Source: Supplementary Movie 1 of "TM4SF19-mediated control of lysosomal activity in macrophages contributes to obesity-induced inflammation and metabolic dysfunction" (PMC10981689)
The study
The authors delete the gene Tm4sf19 in mice, feed the mice a high-fat diet, and ask what this does to macrophages, fat tissue and metabolism.

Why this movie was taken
To watch macrophages directly in the fat of living mice. It is two-photon intravital imaging of surgically exposed gonadal white adipose tissue in anaesthetised, warmed male mice after 8 weeks of high-fat diet. Left panel: wild type (WT). Right panel: global TM4SF19 knockout (KO). Green is the Cx3cr1-GFP reporter, marking monocytes and macrophages (labelled "Macrophages"). Red is tdTomato switched on by Pdgfra-Cre, marking PDGFRA+ cells and all their progeny, including adipocyte progenitors and adipocytes (labelled "Adipocytes"). The printed clock runs from 00:00:00 to 06:00:00 (6 h); the exact time step of the movie frames is not stated. Scale bar 30 µm, drawn in the left panel.

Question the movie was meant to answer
How do the green cells behave over six hours in the fat tissue (position, shape, movement), and does this differ between WT and KO?

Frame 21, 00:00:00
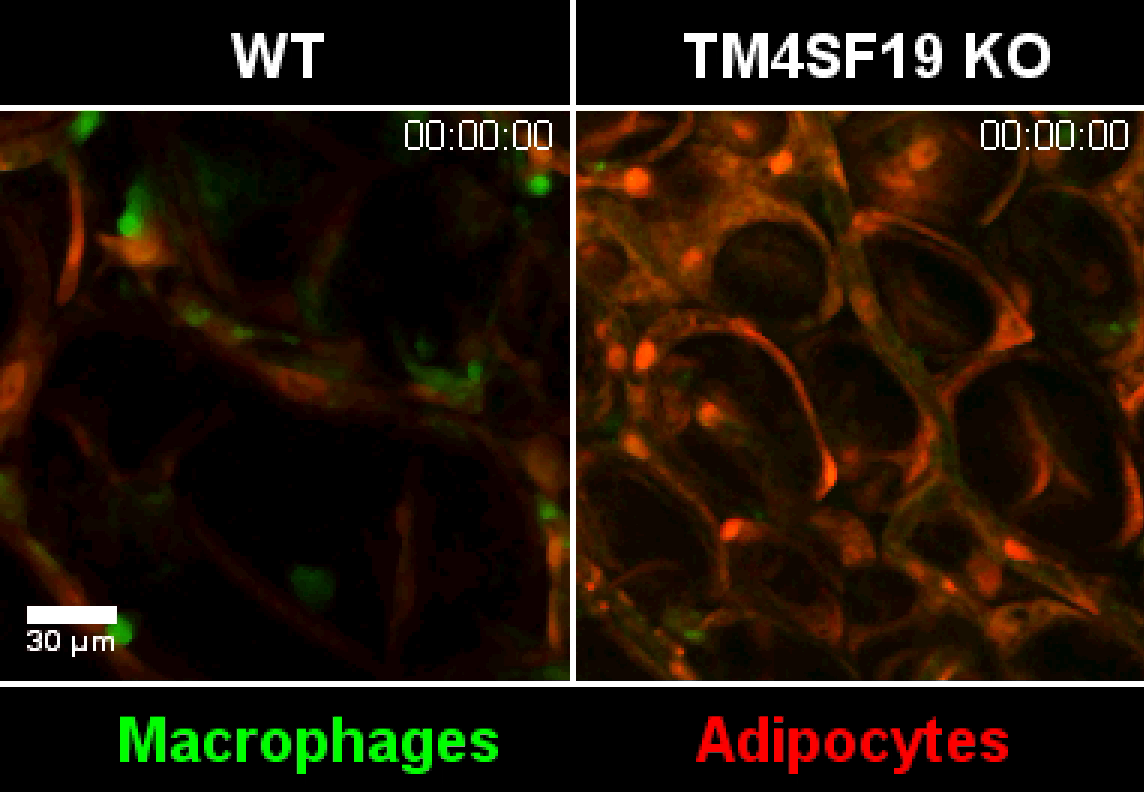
Adipocytes in obese gonadal fat store triglyceride in one huge droplet, squeezing their cytoplasm into a thin shell. Here the tdTomato-labelled rims curve around dark, unlabelled lipid. Between them runs a narrow stroma of vessels, matrix, PDGFRA+ progenitors and macrophages. In other work, macrophages in lean fat clear debris and handle lipid, while a high-fat diet brings in monocytes and gathers lipid-laden macrophages around stressed or dying adipocytes as crown-like structures. The experiment asks whether losing TM4SF19 changes how these cells settle, change shape and move.

At the start, WT macrophages occupy the stroma: several Cx3cr1-GFP cells are compact and round, about 8 µm across, perhaps monocytes or resting macrophages, while others are stretched or irregular along the seam between large adipocytes. One cluster hugs an adipocyte border, but no complete crown is visible. In the KO field, GFP cells are few, small and dim among adipocytes that look smaller if the scale is shared. The compact tdTomato-bright bodies there are probably progenitors or thick, perinuclear adipocyte cytoplasm, and the branching strand is probably a vessel. One optical plane per genotype, with unequal brightness, cannot establish a difference in macrophage number or adipocyte size, and movement cannot yet be judged.

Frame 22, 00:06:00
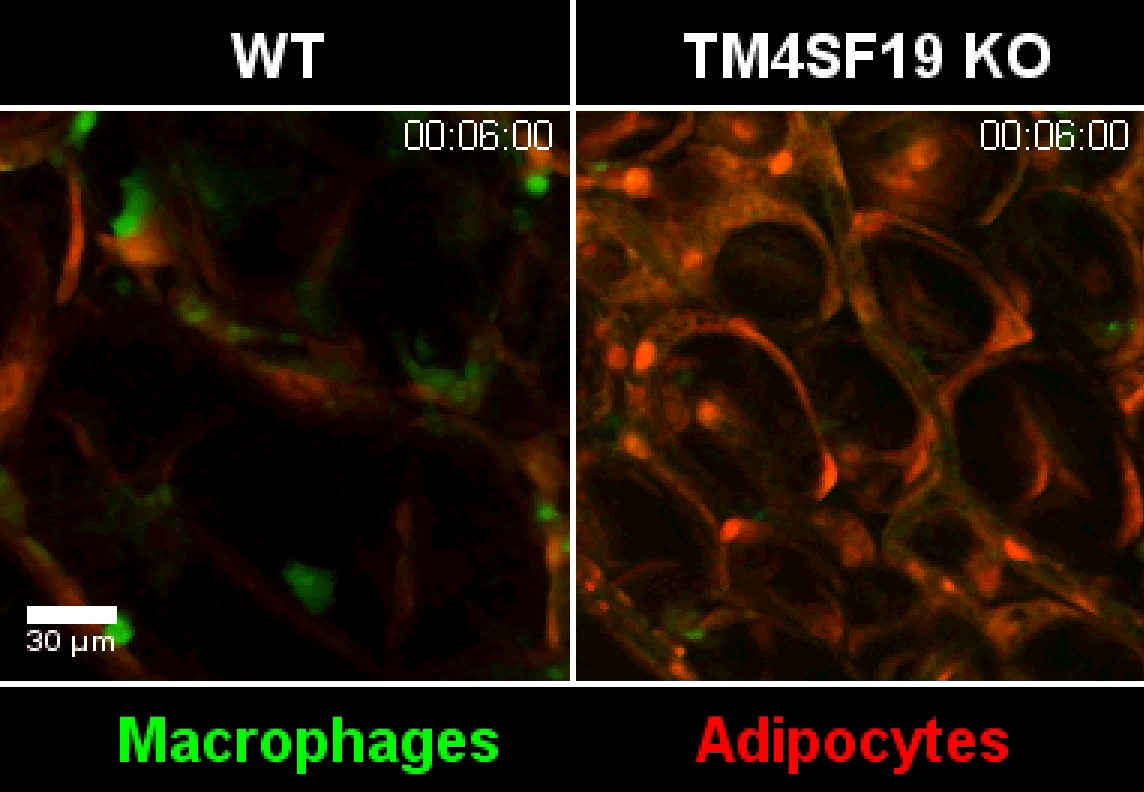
Over these six minutes, some WT macrophages change shape without leaving their places, as tissue macrophages do when they probe their surroundings. The cell beside the tdTomato-bright stromal body goes from a round bright mass with a dim extension to a longer, bent form, still against that body. The isolated macrophage over the large adipocyte becomes more angular, with a blunt corner on one side, and the adipocyte-border cluster loses its bright compact spot and rearranges. Actin-driven protrusion and cortical contraction probably power this. The adipocyte rims barely move, so tissue shift cannot explain it all, though slight focus change could account for the isolated cell's brightening.

Other WT cells, including the compact round ones, stay round and nearly still, so activity varies between neighbours. In the KO, the few small GFP signals flicker slightly but show no clear travel; they are too dim for shape change to be judged, so no genotype difference follows yet.

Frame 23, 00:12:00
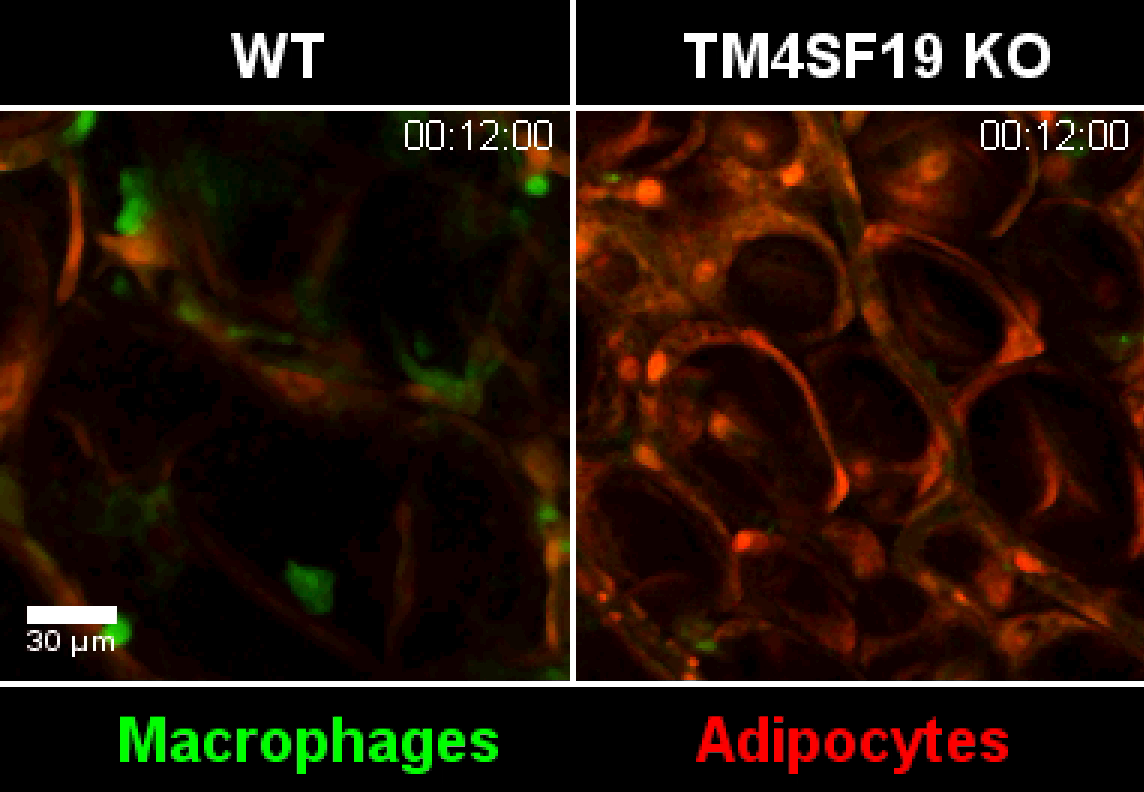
WT macrophages keep remodelling in place, which fits local probing better than migration. The cell by the tdTomato-bright stromal body turns from a smooth, bent form into a lumpier, lobed one without leaving its site, probably as protrusion and cortical contraction shift around its edge. The adipocyte-border cluster now shows a clearer curved arm along the rim, and the isolated cell over the large adipocyte pushes its blunt corner out further. A dim, branched GFP signal over the same adipocyte is easier to make out, though a small focus change could explain that. The compact round cells again barely change, so the neighbours still differ in activity.

In the KO, adipocytes, the branching strand and GFP spots all shift together by about 5 µm, so this is tissue displacement, not cell migration. The GFP spots keep their places relative to nearby adipocytes, so KO macrophages show no clear travel of their own, but they remain too dim for their shape dynamics to be compared with WT.

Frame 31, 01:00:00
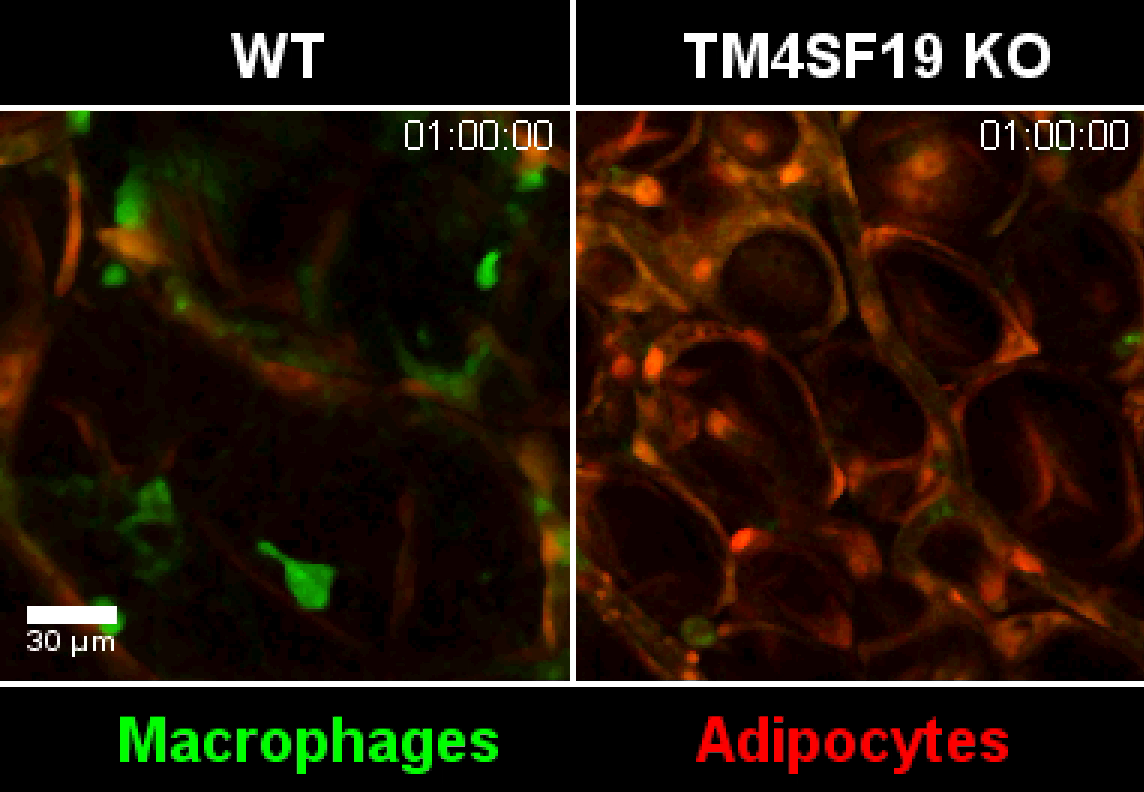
WT macrophages now show two behaviours: anchored probing and probable migration. The isolated cell over the large adipocyte keeps its body in place but, by 00:30, has extended a thin, knob-tipped process about 15 µm long, which persists to 01:00. Actin-driven extension probably lets it sample the adipocyte surface without leaving. Its branched neighbour becomes a brighter lattice of looped processes, though a focus change may contribute.

An angular GFP cell appears near the stroma at 00:54, and six minutes later a compact, elongated cell lies about 15 µm away. If they are the same cell, it moves at roughly 2.5 µm/min, far faster than its settled neighbours, perhaps as a motile monocyte. Entry from another depth remains possible.

In the KO, one dim irregular GFP signal becomes a rounded, ring-like cell in nearly the same place, and weak GFP emerges beside the branching strand. No KO cell shows clear travel, but dimming adipocyte rims suggest a slight plane change, so the contrast with WT remains provisional.

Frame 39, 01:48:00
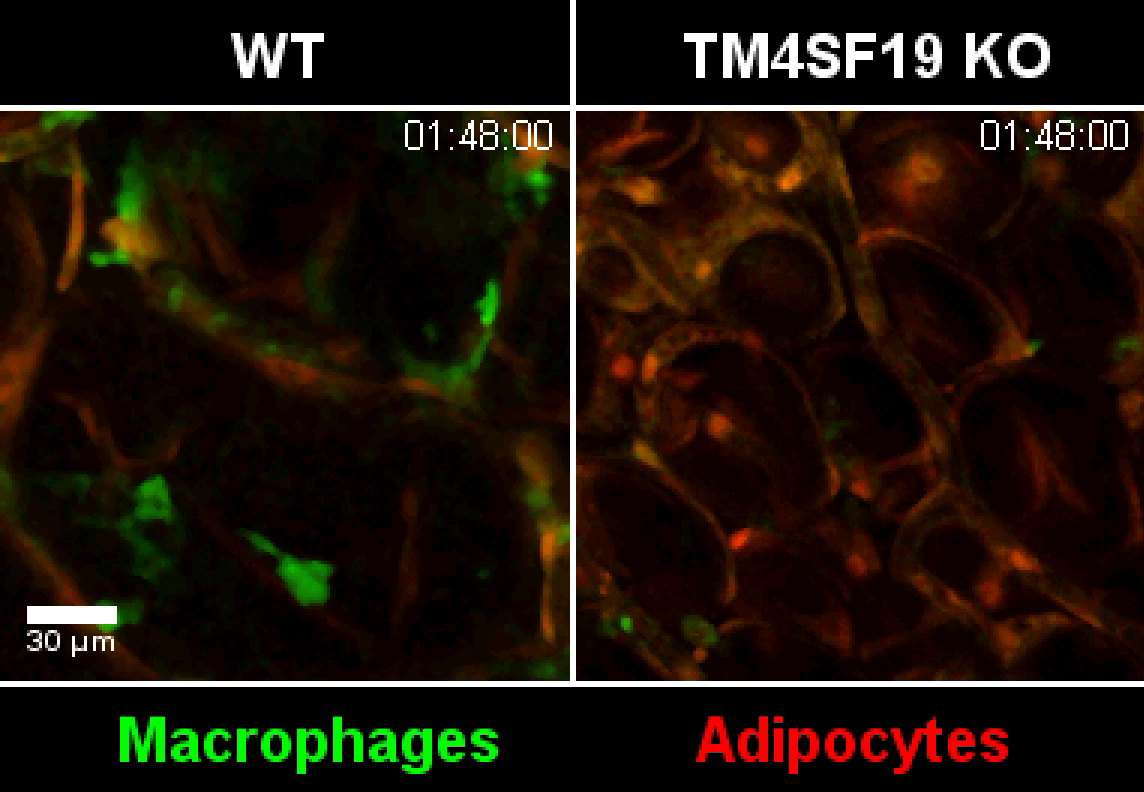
One WT macrophage or monocyte shuttles along a short stretch of adipocyte border, which strengthens the case for a motile cell but shows its travel is confined. The compact cell moves about 13 µm toward the border cluster by 01:06, stretches into a tailed form near the cluster's arm at 01:18, backs off about 25 µm by 01:36, then returns by 01:48. Surrounding rims stay put, so this is cell movement, at up to about 2.5 µm/min, probably actomyosin-driven crawling through matrix. Monocytes patrolling inside vessels of other tissues are faster, about 9-36 µm/min (PMC5742122), so an intravascular route is less likely.

The isolated macrophage keeps its body in place while its process loses its knob and becomes a tapered extension, consistent with continued sampling. The small round cell beside the tdTomato-bright body also becomes flattened and branched, so roundness was not a fixed inactive state.

In the KO, a GFP cell comes into view beside an adipocyte corner at 01:36, lies about 12 µm away at 01:42, and only a small bright remnant is back at the corner at 01:48 (assuming a shared scale). If they are the same cell, a KO cell also shuttles, though dimming of the whole field leaves a focus change possible. The ring-like cell stays in place.

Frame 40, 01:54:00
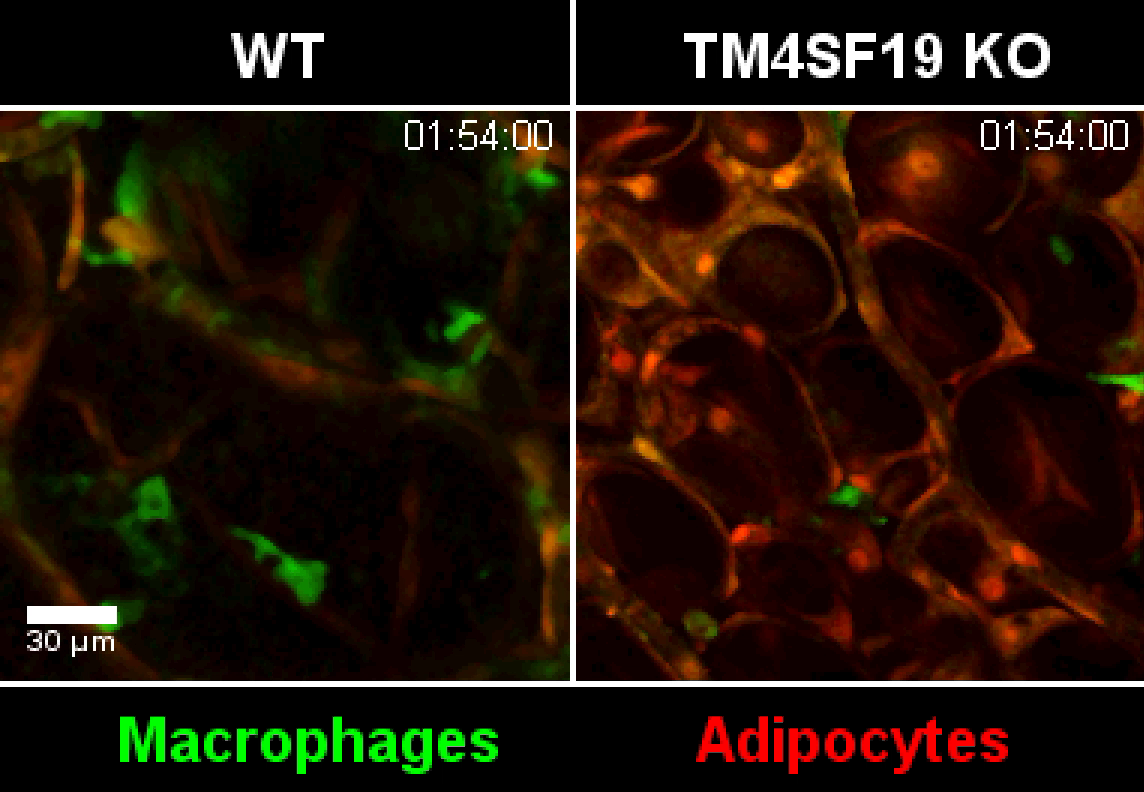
In WT fat, the motile cell at the adipocyte border gathers itself in against the cluster. Its body, drawn out along the rim at 01:48, is now shorter, and its brightest part lies about 10 µm away, alongside the cluster's GFP arm. That arm was visible as a separate strip while the cell was farther off, so the two are probably neighbours touching. Neighbouring rims hold still, so this fits the confined crawling seen earlier, probably by actomyosin contraction. The isolated macrophage stays anchored while its thin process becomes broader and more irregular, as though cytoplasm is flowing into it.

In the KO, adipocyte rims sharpen and brighten while shifting less than 2 µm, indicating a depth or signal change. GFP cells that come into view at an adipocyte junction and at the field's edge therefore need not have migrated. A compact cell now over an adipocyte could be the corner cell about 30 µm further on, or a different cell, so travel there remains unproven. The ring-like cell remains in place. The KO macrophages' earlier dimness partly reflected imaging conditions, not simply weak or absent cells.

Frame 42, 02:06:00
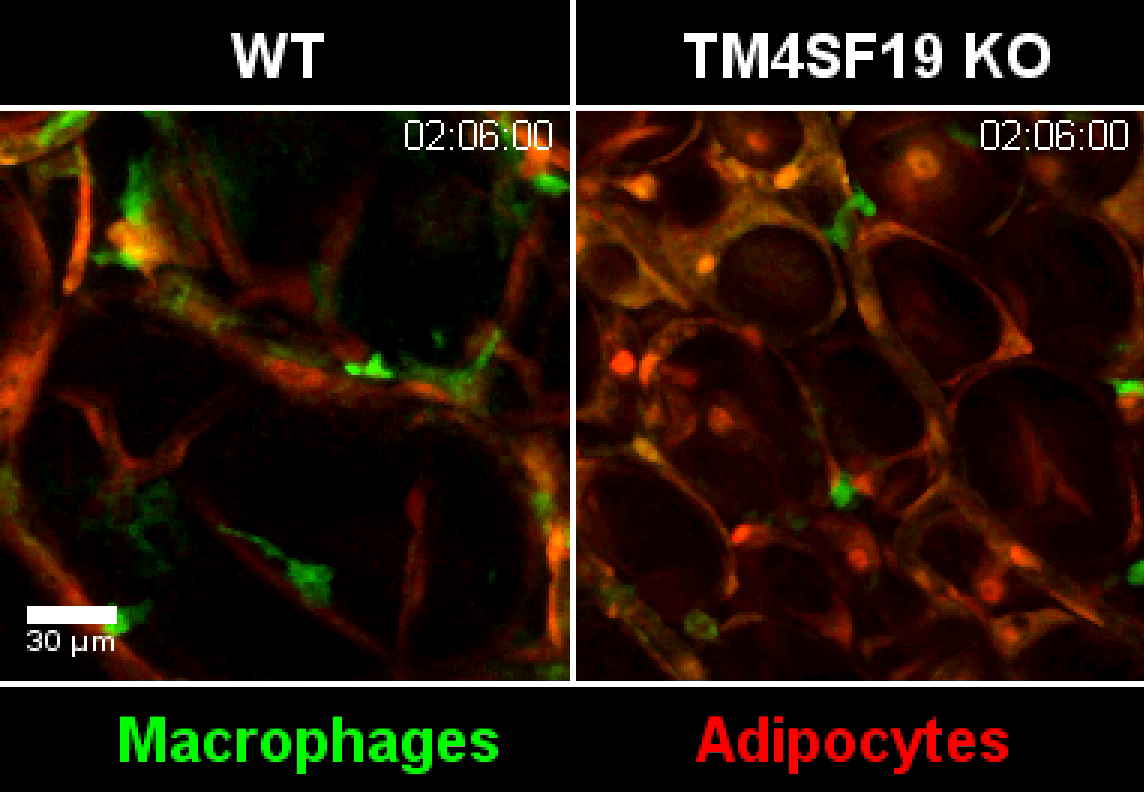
The motile WT cell leaves the border cluster and travels along the seam between large adipocytes, so its patrol is less confined than I thought. It covers about 25 µm by 02:00, then about 10 µm more by 02:06, slowing from roughly 4 to under 2 µm/min as it changes from a streamlined body to a compact, lobed one. This suggests amoeboid crawling followed by a pause to probe. The cluster's arm stays behind, so it belongs to a separate, settled cell or process. The isolated macrophage stays anchored, its process longer and thinner. Its lattice-like neighbour fades as adipocyte rims sharpen, so a plane change, not departure, may explain that.

In the KO, a tapered cell appears beside the branching strand at 02:00 and becomes hooked and forked, its body several micrometres further along, while nearby rims hold position. KO cells can therefore remodel and probably crawl. The junction cell rounds up and the ring-like cell stays put; the cell over an adipocyte is lost from view, its fate unclear.

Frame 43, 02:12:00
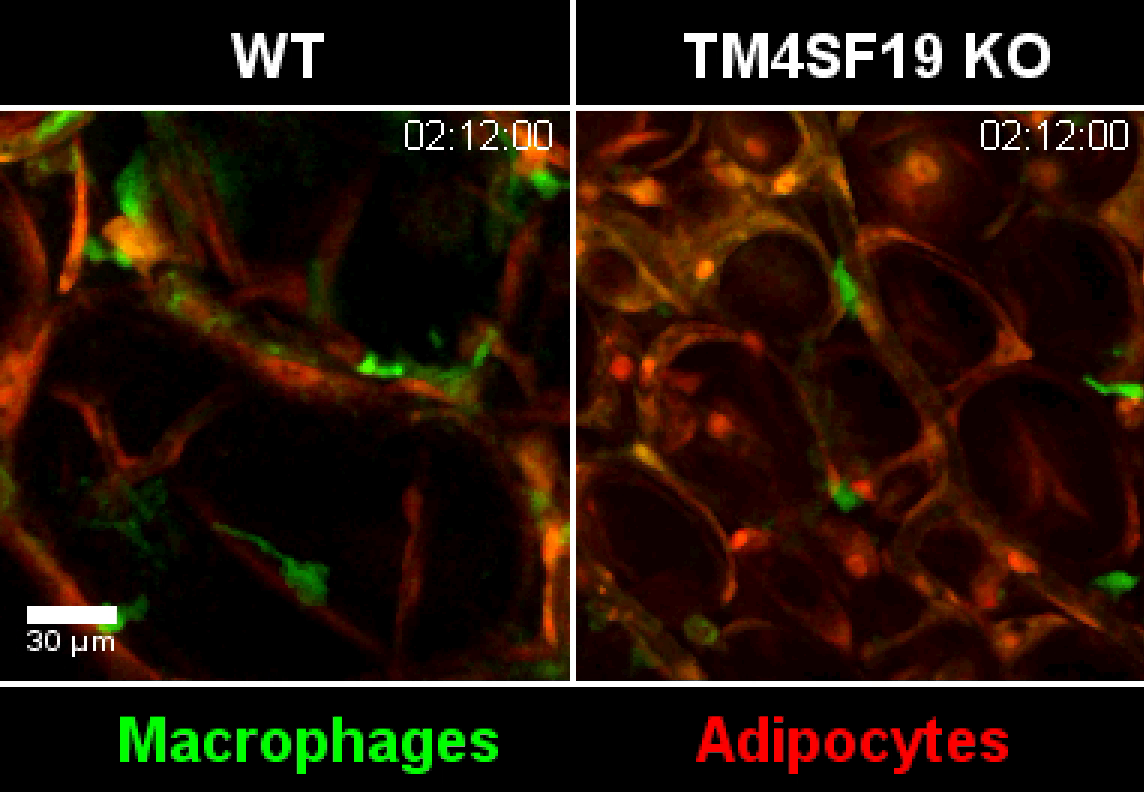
A KO macrophage or monocyte now crawls through the stroma at about the pace of the motile WT cell, so losing TM4SF19 does not abolish movement. The hooked, forked cell beside the branching strand appears to have travelled about 20 µm along it (assuming a shared scale and the same cell), more than 3 µm/min, while nearby rims shift only 1-2 µm. It has also drawn in its hook and become a spindle between strand and adipocyte, as though probing gave way to polarised crawling, probably by actomyosin contraction in a confining gap. Another KO cell, at the field's edge, extends a thin process of roughly 10-15 µm from a body that barely moves. A second cell has slid fully into view from the edge near where the strand leaves the field, so cells are entering sideways as well as by depth. The junction and ring-like cells stay put, so KO cells also mix anchored and motile behaviour.

In WT, the motile cell stretches and slides about 4-5 µm back toward the GFP-positive arm of the border cluster, a short reversal after its pause. The isolated macrophage remains anchored with its process out.

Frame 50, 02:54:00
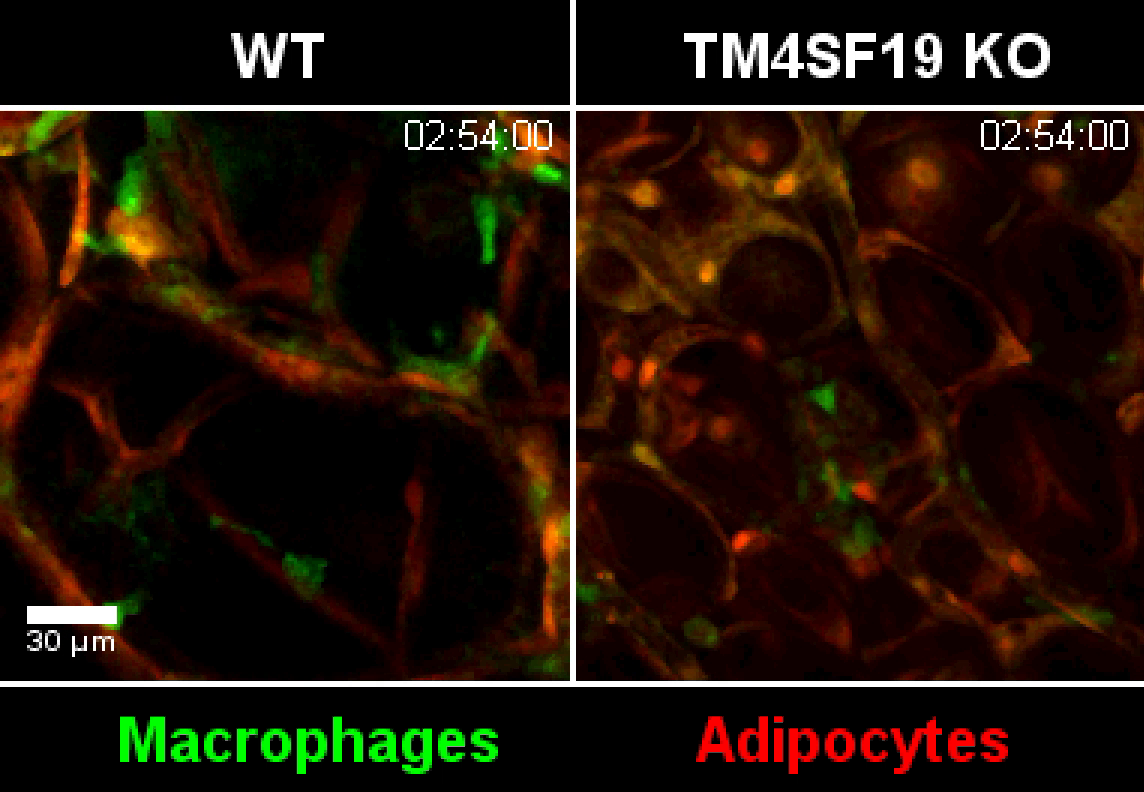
The motile WT cell retraces its route, as a cell searching a limited territory would. It crawls about 15 µm along the seam to the cluster's GFP-positive arm by 02:18, branches against it at 02:24, passes its tip by 02:30, and by 02:36 is back on the adipocyte border along which it shuttled before 01:48. Over these 60 µm or so it averages about 2 µm/min. It then stretches to over 20 µm by 02:48 and holds that form. The isolated macrophage stays anchored while its process thins.

In the KO, the strand-side cell advances another 18 µm by 02:18, rounds up, then leaves view. The field-edge cell, whose body had been nearly stationary, now travels: it rounds up by 02:24, passes an adipocyte corner at 02:30 and reaches the strand by 02:36, about 55 µm in 18 minutes (assuming a shared scale). A similar cell lies on the strand's other side at 02:48, so it may have crossed. The second cell that entered from the edge crawls about 12 µm, then stretches along the strand to over 20 µm by 02:30. Meanwhile, lacy GFP patches spread over an adipocyte and keep rearranging, one becoming a triangular cell. Macrophages may be gathering or probing on its surface, but fading nearby rims mean a plane change probably contributes, so this is not yet a crown.

